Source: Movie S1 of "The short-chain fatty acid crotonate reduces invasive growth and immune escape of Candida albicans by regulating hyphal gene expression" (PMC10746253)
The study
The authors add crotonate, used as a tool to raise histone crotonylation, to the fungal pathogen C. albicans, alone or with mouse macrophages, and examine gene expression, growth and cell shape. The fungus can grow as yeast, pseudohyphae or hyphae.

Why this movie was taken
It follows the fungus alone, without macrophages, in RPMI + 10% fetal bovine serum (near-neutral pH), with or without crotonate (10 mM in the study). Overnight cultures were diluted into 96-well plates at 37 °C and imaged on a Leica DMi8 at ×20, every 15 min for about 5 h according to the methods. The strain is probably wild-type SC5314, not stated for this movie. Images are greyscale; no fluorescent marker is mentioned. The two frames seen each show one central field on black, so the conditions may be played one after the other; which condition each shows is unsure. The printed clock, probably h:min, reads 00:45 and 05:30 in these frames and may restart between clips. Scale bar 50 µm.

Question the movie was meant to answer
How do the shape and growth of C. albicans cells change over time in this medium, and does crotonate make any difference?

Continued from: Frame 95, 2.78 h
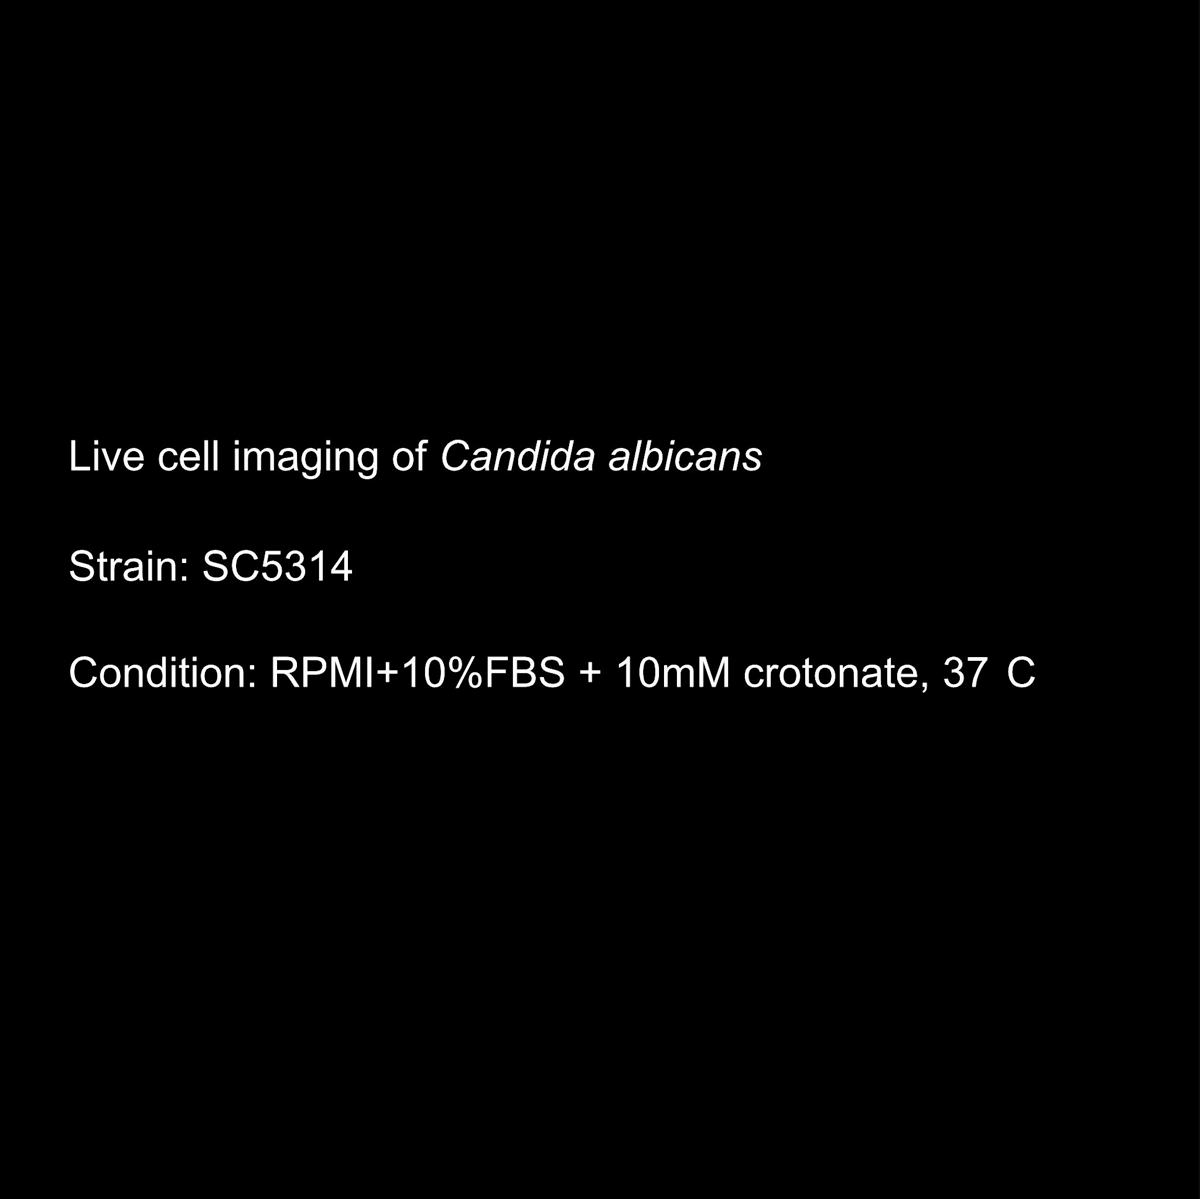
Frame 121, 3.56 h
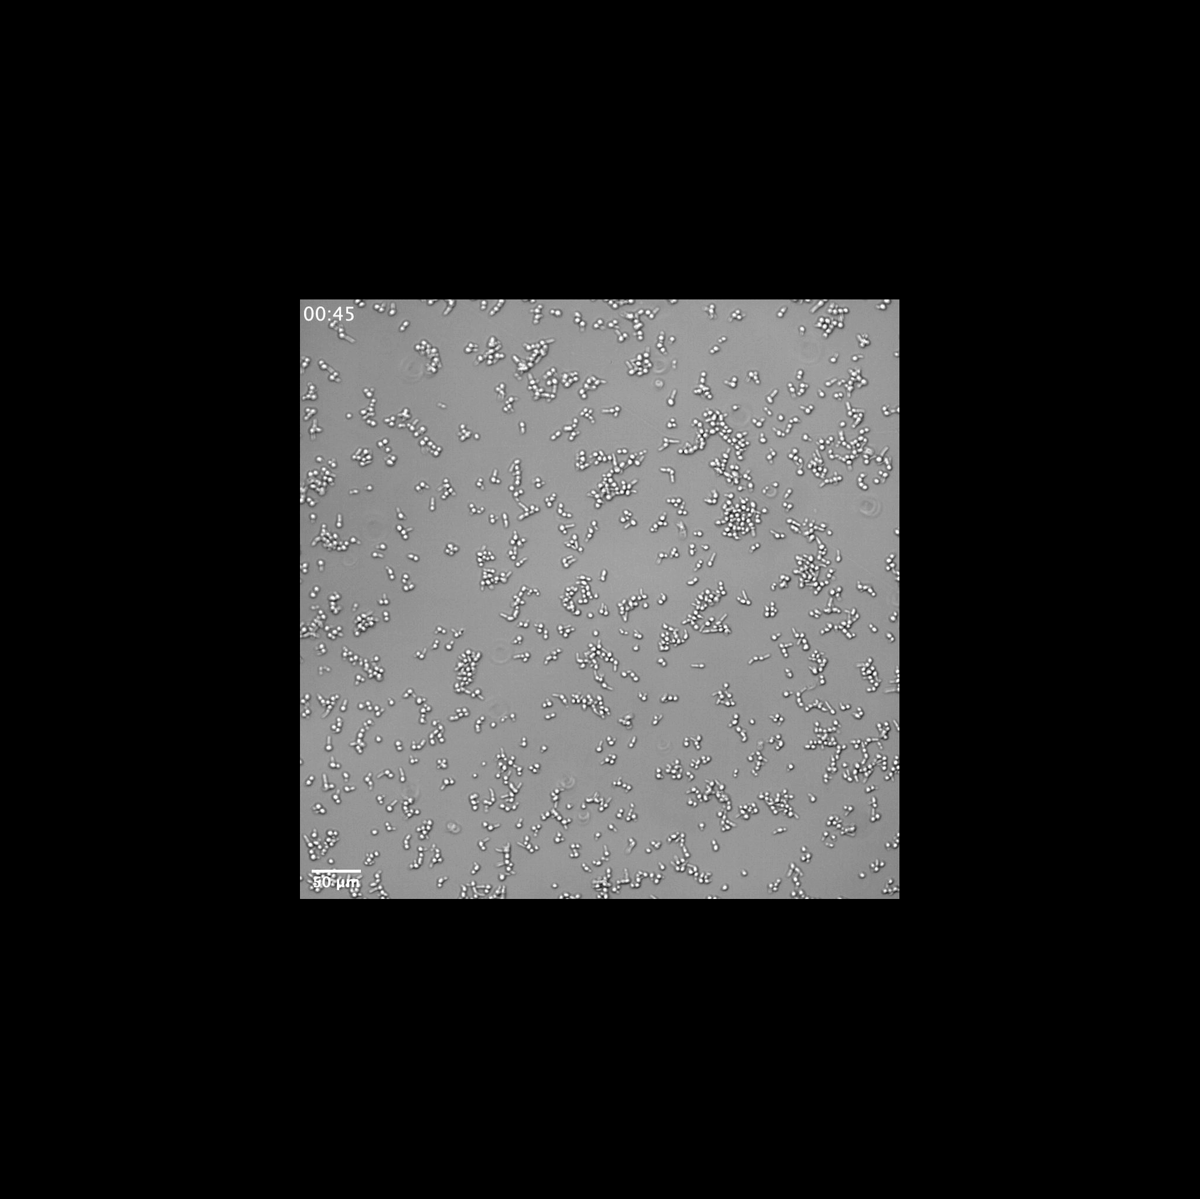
With crotonate present, *C. albicans* has begun to leave the yeast form, but at 00:45 it appears less advanced than the crotonate-free control was at the same clock time. Many cells here are still round, in doublets or small clusters, or carry only a short bump. A clear minority have narrow, straight germ tubes about one to two mother diameters long, whereas most control cells already had tubes. The total tube length per round cell is roughly half the control's.

Crotonate therefore does not block polarised growth outright. Fewer and shorter tubes suggest delayed or weaker initiation, perhaps through altered induction of hyphal genes, slower exit from rest or metabolic stress; shape alone cannot implicate histone crotonylation. Some doublets and bumps could be yeast buds or touching neighbours, and slightly blurred cells may not have settled, which would hide tubes that point upward.

About a quarter more round cells lie in this field than in the control's, so density does not match exactly. A difference of 10–15 minutes in set-up could also mimic this lag, so later frames must show whether these cells catch up, extend slowly or bud.

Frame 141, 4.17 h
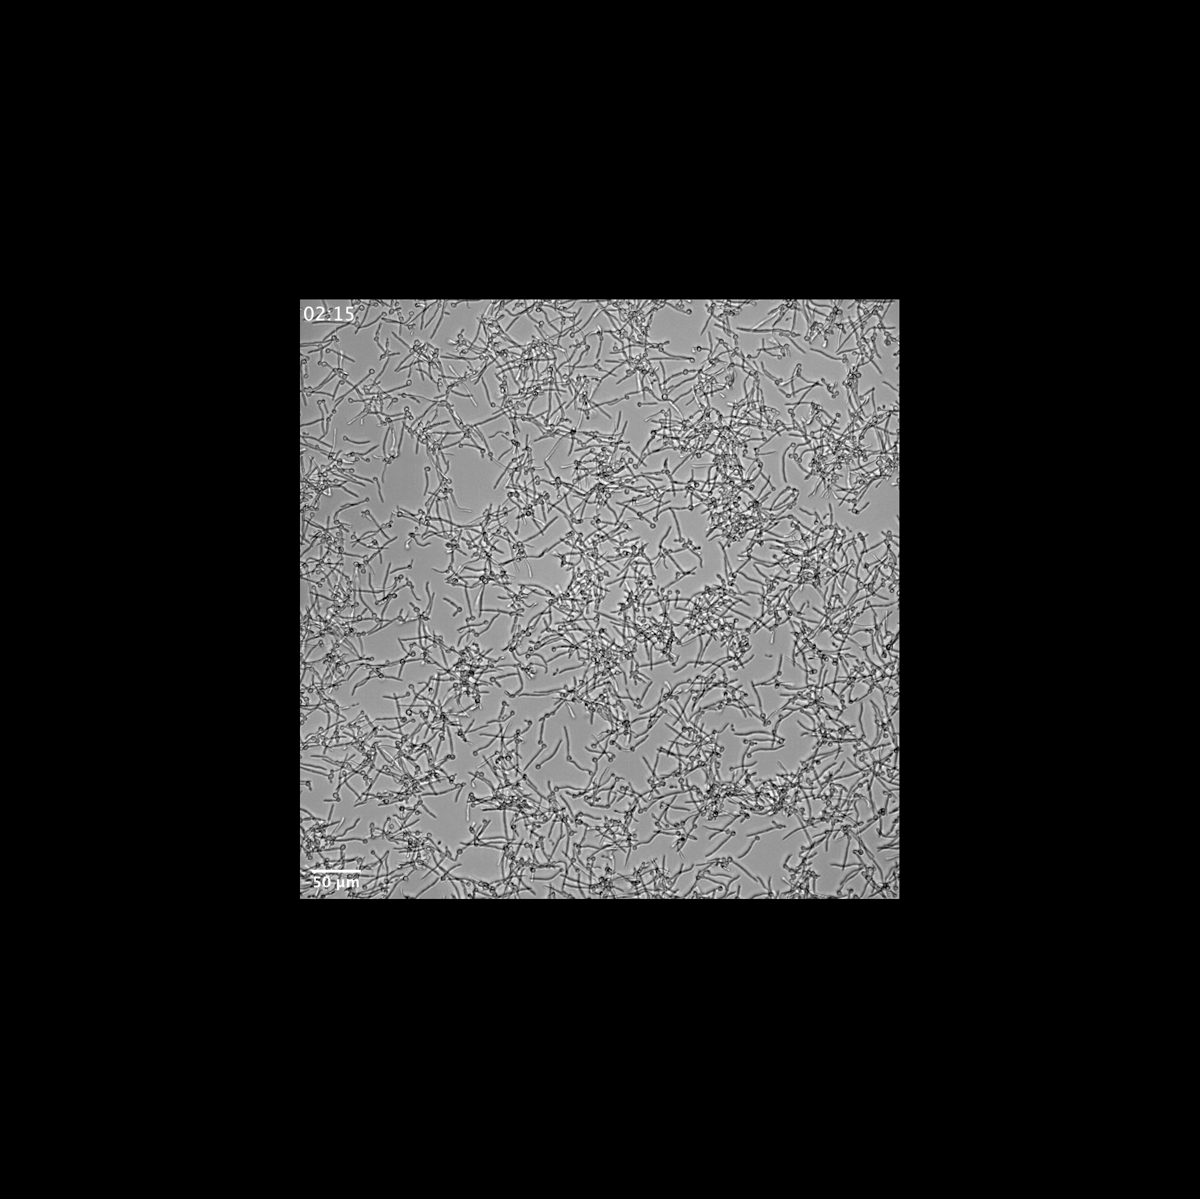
With crotonate present, the *C. albicans* cells commit to hyphal growth after all. Many of the round cells and short bumps of 00:45 have slender tubes by 01:00, nearly all have germinated by 01:30, and many filaments reached roughly 25–40 µm by 02:15. The crotonate-free control reached about 35–50 µm at the same clock time.

Traceable filaments grow at 0.33–0.41 µm per minute, against 0.33–0.45 in the control, and at 01:30 they were about 5 µm shorter. That fits a start some 10–15 minutes late followed by near-normal extension. This is no more than one imaging interval, so unequal set-up times could explain it, and slightly slower tips remain possible. Crotonate could delay relief of Nrg1 repression, or slow exit from rest through metabolic or weak-acid stress. Once polarity is established, tip-directed secretion evidently works.

Between 00:45 and 01:15 many cells and small groups shift or settle, so attachment is still loose. After that most mothers keep their places while tubes radiate from the clumps and cross. The darker, coarser outlines after 01:30 are mainly a focus change. No wave of yeast budding is evident so far, so any defect looks more like delayed initiation than failed maintenance; later frames must test this.

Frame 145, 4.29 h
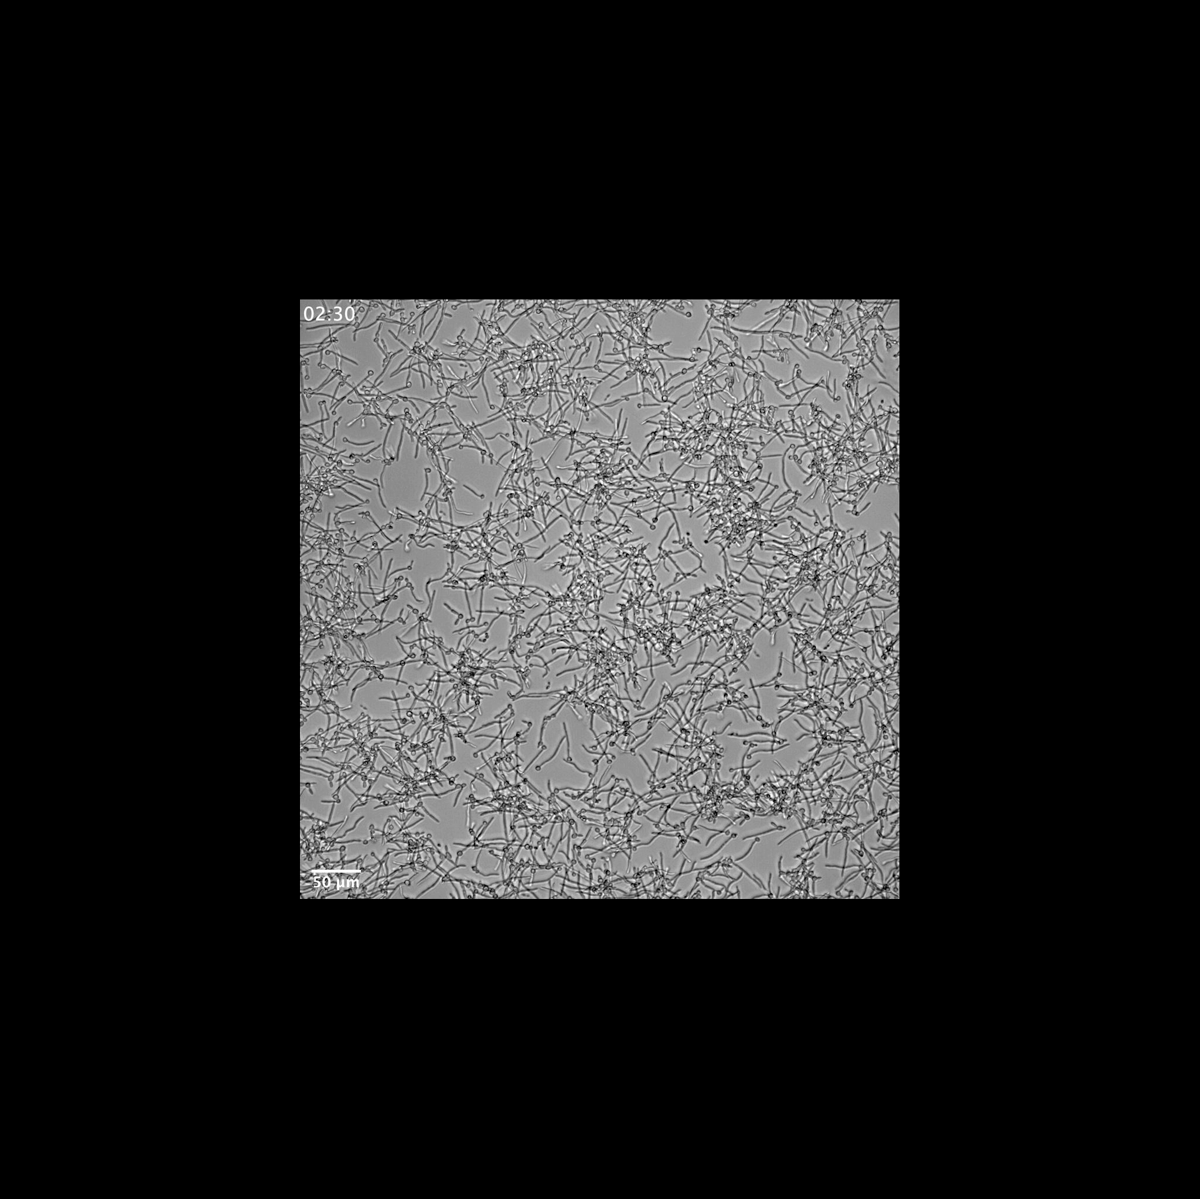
With crotonate present, the *C. albicans* hyphae are still elongating at their tips, with no sign of a stall. Over these 15 minutes by the printed clock, mothers mostly hold their places, while isolated filaments that can be followed from mother to tip lengthen by roughly 4–7 µm. That is about 0.3–0.5 µm per minute, overlapping the crotonate-free control's 0.33–0.45, although one short interval and a few accessible filaments give only a rough estimate.

This modestly favours a late start over persistently slow extension: once the tip's secretory machinery is running, crotonate apparently does not strongly limit wall and membrane delivery. A small rate deficit could still be hidden, and unequal set-up times could explain the lag.

The filaments remain narrow and the mothers round, with no evident return to budding. More filaments now cross around the clumps, but open gaps persist, so filament maintenance over the later hours still has to be tested.

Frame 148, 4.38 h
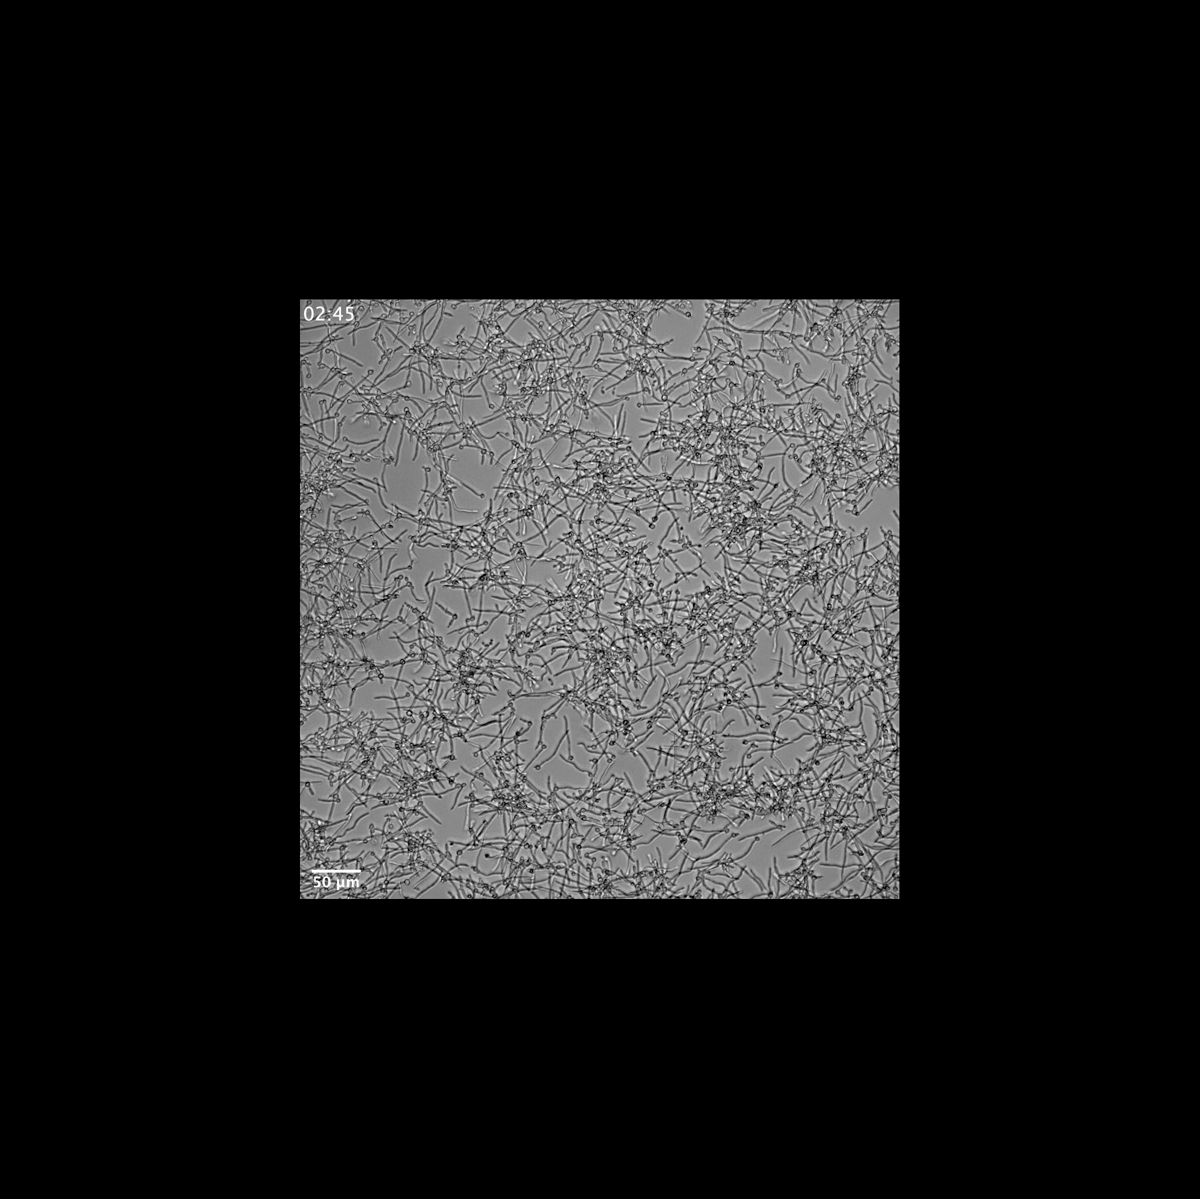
With crotonate present, the *C. albicans* hyphae keep extending at a near-steady pace from anchored mothers. Mothers that can be matched in the sparser areas have hardly moved over these 15 minutes by the printed clock, while the free ends of their filaments advance roughly 4–8 µm. That is about 0.3–0.5 µm per minute, as in the previous interval. A second interval at this pace weakens the idea of progressive slowing and again favours a late start, though a modest rate deficit against the control cannot be excluded.

The response is uneven: an occasional germling still has only short projections beside much longer neighbours. Such cells probably left rest late or are growing slowly, but the control may contain similar stragglers.

Many newer segments are gently wavy but remain narrow, so their tips probably steer slightly while secretion stays focused at the apex. Gaps narrow as filaments cross them, and no budding from filaments is evident.

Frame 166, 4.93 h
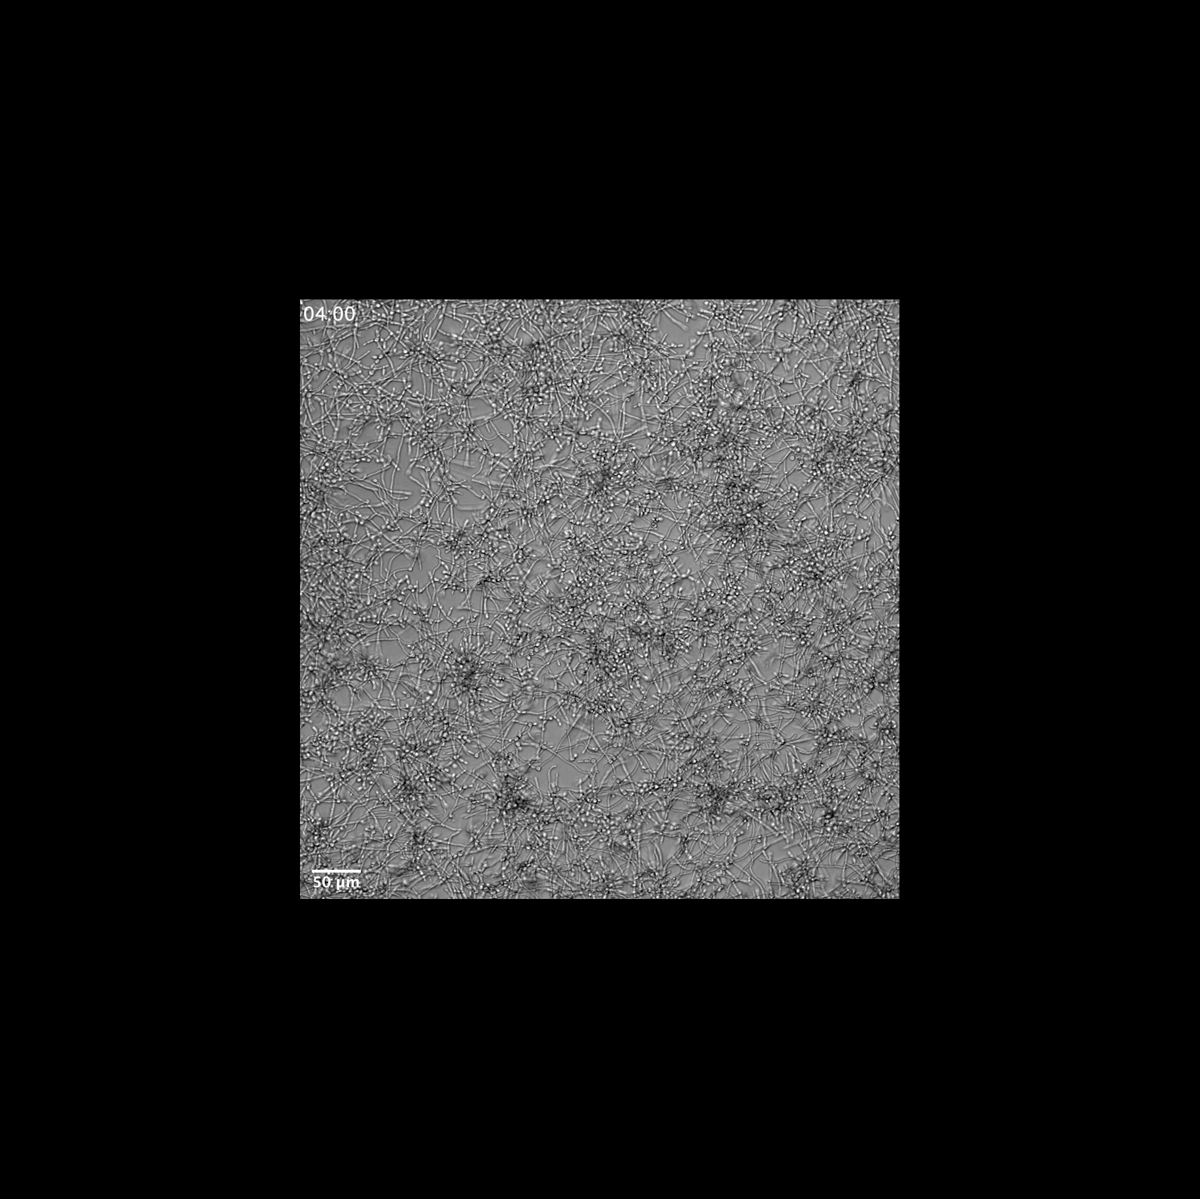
With crotonate present, *C. albicans* sustains hyphal growth, and separate germlings are now joining into a mesh. Over these 75 minutes by the printed clock, mothers in the sparser areas keep their places while their filaments lengthen steadily, crossing or narrowing most gaps. One tip that stays in the clear advances about 26 µm between 02:45 and 03:45, or 0.4 µm per minute, the control's rate. Overlap prevents such tracing elsewhere, so one filament cannot stand for all.

The abrupt appearance of many bright round spots at 03:45 is mainly a focus change that brightens mothers and perhaps crossings or upright tips; budding on that scale within 15 minutes is implausible, though occasional buds could be hidden. The dense clumps become finely tangled hubs, so hyphae are probably stacking and growing upward there.

The crotonate-free control was also an almost continuous mesh at 03:45, so crotonate does not visibly prevent hyphal maintenance. Similar coverage fits an early lag that matters less as filaments lengthen, but this field also began with about a quarter more round cells, which could hide a modest deficit.

